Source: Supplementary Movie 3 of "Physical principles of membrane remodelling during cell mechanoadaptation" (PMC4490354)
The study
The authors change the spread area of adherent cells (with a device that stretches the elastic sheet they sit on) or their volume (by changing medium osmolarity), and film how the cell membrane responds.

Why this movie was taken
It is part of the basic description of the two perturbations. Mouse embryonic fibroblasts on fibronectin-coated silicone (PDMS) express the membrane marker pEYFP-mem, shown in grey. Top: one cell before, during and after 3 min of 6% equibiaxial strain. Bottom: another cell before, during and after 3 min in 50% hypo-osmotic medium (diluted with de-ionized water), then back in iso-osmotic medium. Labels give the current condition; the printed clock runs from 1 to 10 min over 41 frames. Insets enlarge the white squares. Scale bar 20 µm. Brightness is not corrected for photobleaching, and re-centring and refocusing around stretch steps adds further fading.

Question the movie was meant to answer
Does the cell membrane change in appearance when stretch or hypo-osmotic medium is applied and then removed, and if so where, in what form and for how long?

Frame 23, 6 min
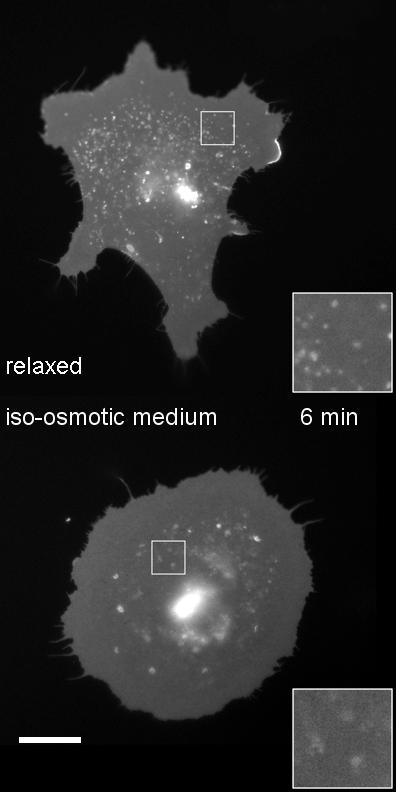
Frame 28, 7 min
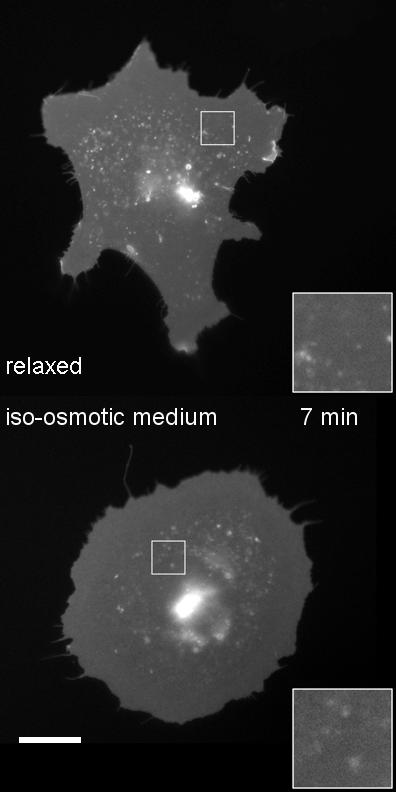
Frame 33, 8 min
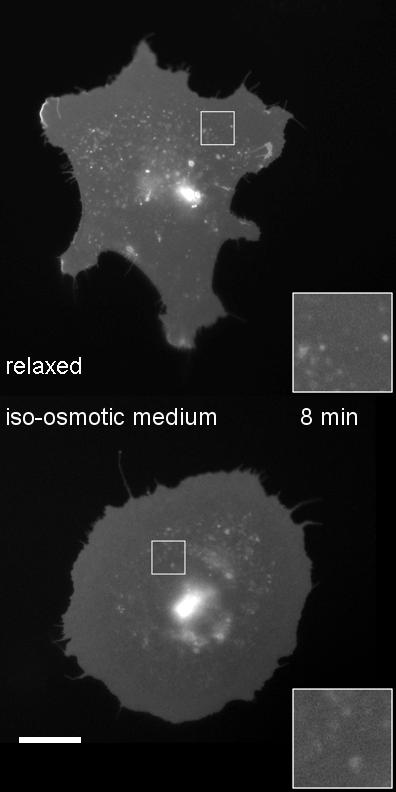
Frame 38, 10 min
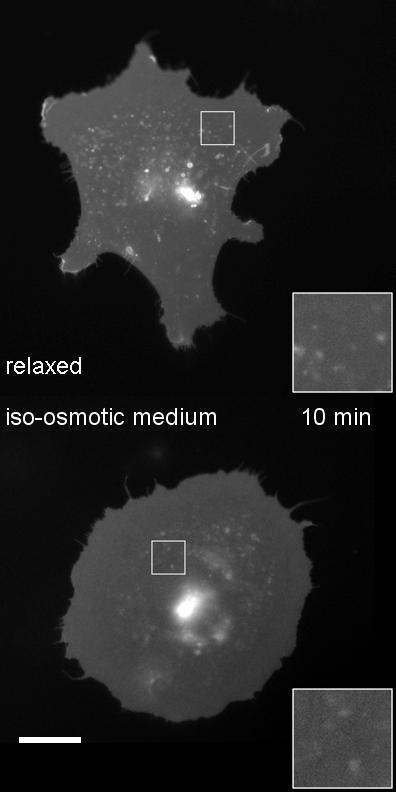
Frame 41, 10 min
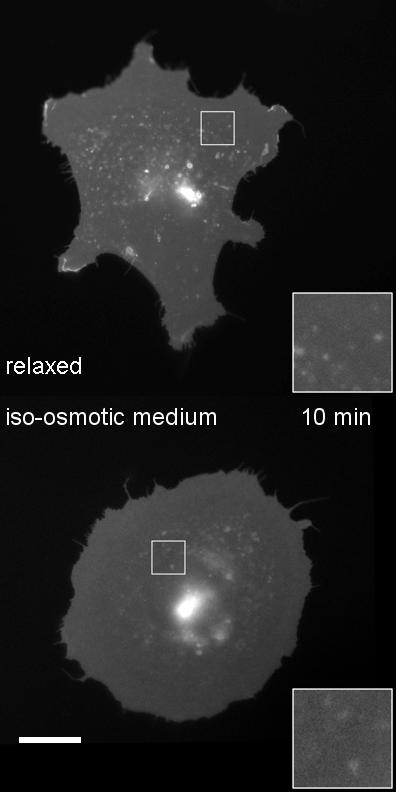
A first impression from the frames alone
A linear membrane fold seems to turn around a corner before a strong crescent forms there. In the frames, a thin bright line lies along the upper margin near this corner (27–29), a short arc sits closer to the corner (30), an oblique line follows (31), then a line roughly parallel to the side rim (33), joined by a bright crescent at the corner rim (33–36). If these are one structure, the fold travels sideways along the margin and changes orientation over roughly 1.5 min instead of moving straight rearward. Lateral ruffle waves are known in other cells. Inference: an actin wave may be steered around the corner, or a loose fold of surplus membrane may be swept there and seed the later crescent. At about 15 s per frame, separate successive ruffles are an alternative.

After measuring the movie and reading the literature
Swinging filopodia mistaken for a travelling membrane fold
After a stretched fibroblast is released, two thin finger-like filopodia that first stick out from its edge swing round one after the other and come to lie across the cell's outline, which in still frames looks like a single membrane fold turning a corner.

What cannot be tested comes first: there is no faster imaging, depth information or actin label, and only five frames before stretch, so the cause of the motion and any role of stretch release stay open.

The first reader saw real structures but joined them wrongly. After release, two filopodia grow from the upper margin near the left corner, with bases about 6.5 um apart. The right-hand one (B) reaches 9 um by frame 23, then dims and blurs. By frame 27 a sharp line of about 7 um lies just inside the margin nearby. The left-hand one (A) is then still outside, pointing up and right. It fades along the margin in frame 29; in frame 30 a line appears inside from the same base and swings from about -45 to -87 degrees by frame 33.

For A the exchange is clean. Outside signal stays near 20 grey levels through frame 28 and is gone by frame 30. Inside signal is at most 5.5 through frame 29, then 18-23 in frames 30-33, while the same search in a neighbouring control region never exceeds 3.3. Length and brightness match. For B the timing agrees, but its base shifts, its inside window is not clean and the inside line is brighter, so an overlapping edge ruffle is possible. The two coexist in frames 27-28 and 30, which one travelling fold cannot explain.

The crescent is separate. It brightens along the upper and lower rim together while line A is 15-25 pixels away. Similar crescents form at the opposite corner from frame 22 and in Movie 5 without a preceding line. Whether line A later joins its inner border is unresolved.

Folding is seen in 3 events in 2 cells: two here and one in the Movie 6 control cell, one of five movies opened. Many other filopodia of the main cell stay outside, so this is not their general fate. Thin-edge turnover is lower in the one ATP-depleted cell (0.079 against 0.266 per frame), a hint only.

The paper does not discuss this. Fig. 2a samples the same cell too sparsely, and Figs 3-5 and Supplementary Fig. 3 do not show it. Filopodia pivoting about their base and moving sideways or rearward are established (PMC8960877; PMC2910478). What is left as new is a modest setting for a known behaviour. Low interest.

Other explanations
1) One fold or actin wave steered round the corner: about 3%. Against: two bases, coexistence, filopodial width and brightness, free inner tip.
2) Separate short ruffles arising in place (the first reader's alternative): about 6% for A, about 15% for B. For: structures are independent; B is brighter and lies along the margin. Against: each appears as an external filopodium of similar base and length vanishes.
3) Surplus membrane swept to the corner and seeding the crescent: about 3%. Against: the crescent rises along the whole rim while line A is separate, and crescents form with no such line at the right corner from frame 22 and in Movie 5. Line A may join the inner edge of the crescent from frame 34 (9.3 at 114 deg in frame 34, then lost), which is unresolved.
4) Focus, compression or drift artefact: under 1%.

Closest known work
PMC8960877 (opened, passages), the nearest: filopodia twist, bend and sweep about their base; mean tip angular velocity 0.1-0.5 deg/s in its cells, and it cites 1.2 rad/s for macrophages. Same: pivoting about a base. Different: no stretch and, in the passages read, no folding across the cell. Here A turns about 140 deg in projection over 5 frames (roughly 70 s). Left as new: only the setting (after stretch release) and the end position across the cell body.
PMC2910478 (opened, passages): lateral filopodia move along the lamellipodium or toward the cell body and can merge. Same: sideways and rearward transport. Different: bundles embedded in a lamellipodium.
PMC3369929 (opened, passages): filopodia of infected dendritic cells pivot along arcs. Different cell and context.
PMC11507850 (opened, passages): ruffle review, backward-lifting lamellipodia. Related only.
PMC7296148 (abstract only): lateral filopodia drift in backward actin flow.

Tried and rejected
Single-fold tracking across frames 27-33: rejected (two bases, coexistence). Crescent seeded by line A: rejected on timing and distance. Random-line nulls: contaminated by the line itself (frames 30, 33) and by reservoirs (Movie 6), so replaced for A by a control-region search and for Movie 6 by before/after comparison. The inside best angle after frame 34 in a check is unreliable because the crescent enters; the stricter measure in a check drops to 2.5-4.7 there. Same event in the hypo-osmotic cell: its long filopodium sways outside but was not seen to fold in. ATP comparison: thin-edge turnover does not isolate filopodia and rests on one cell each.

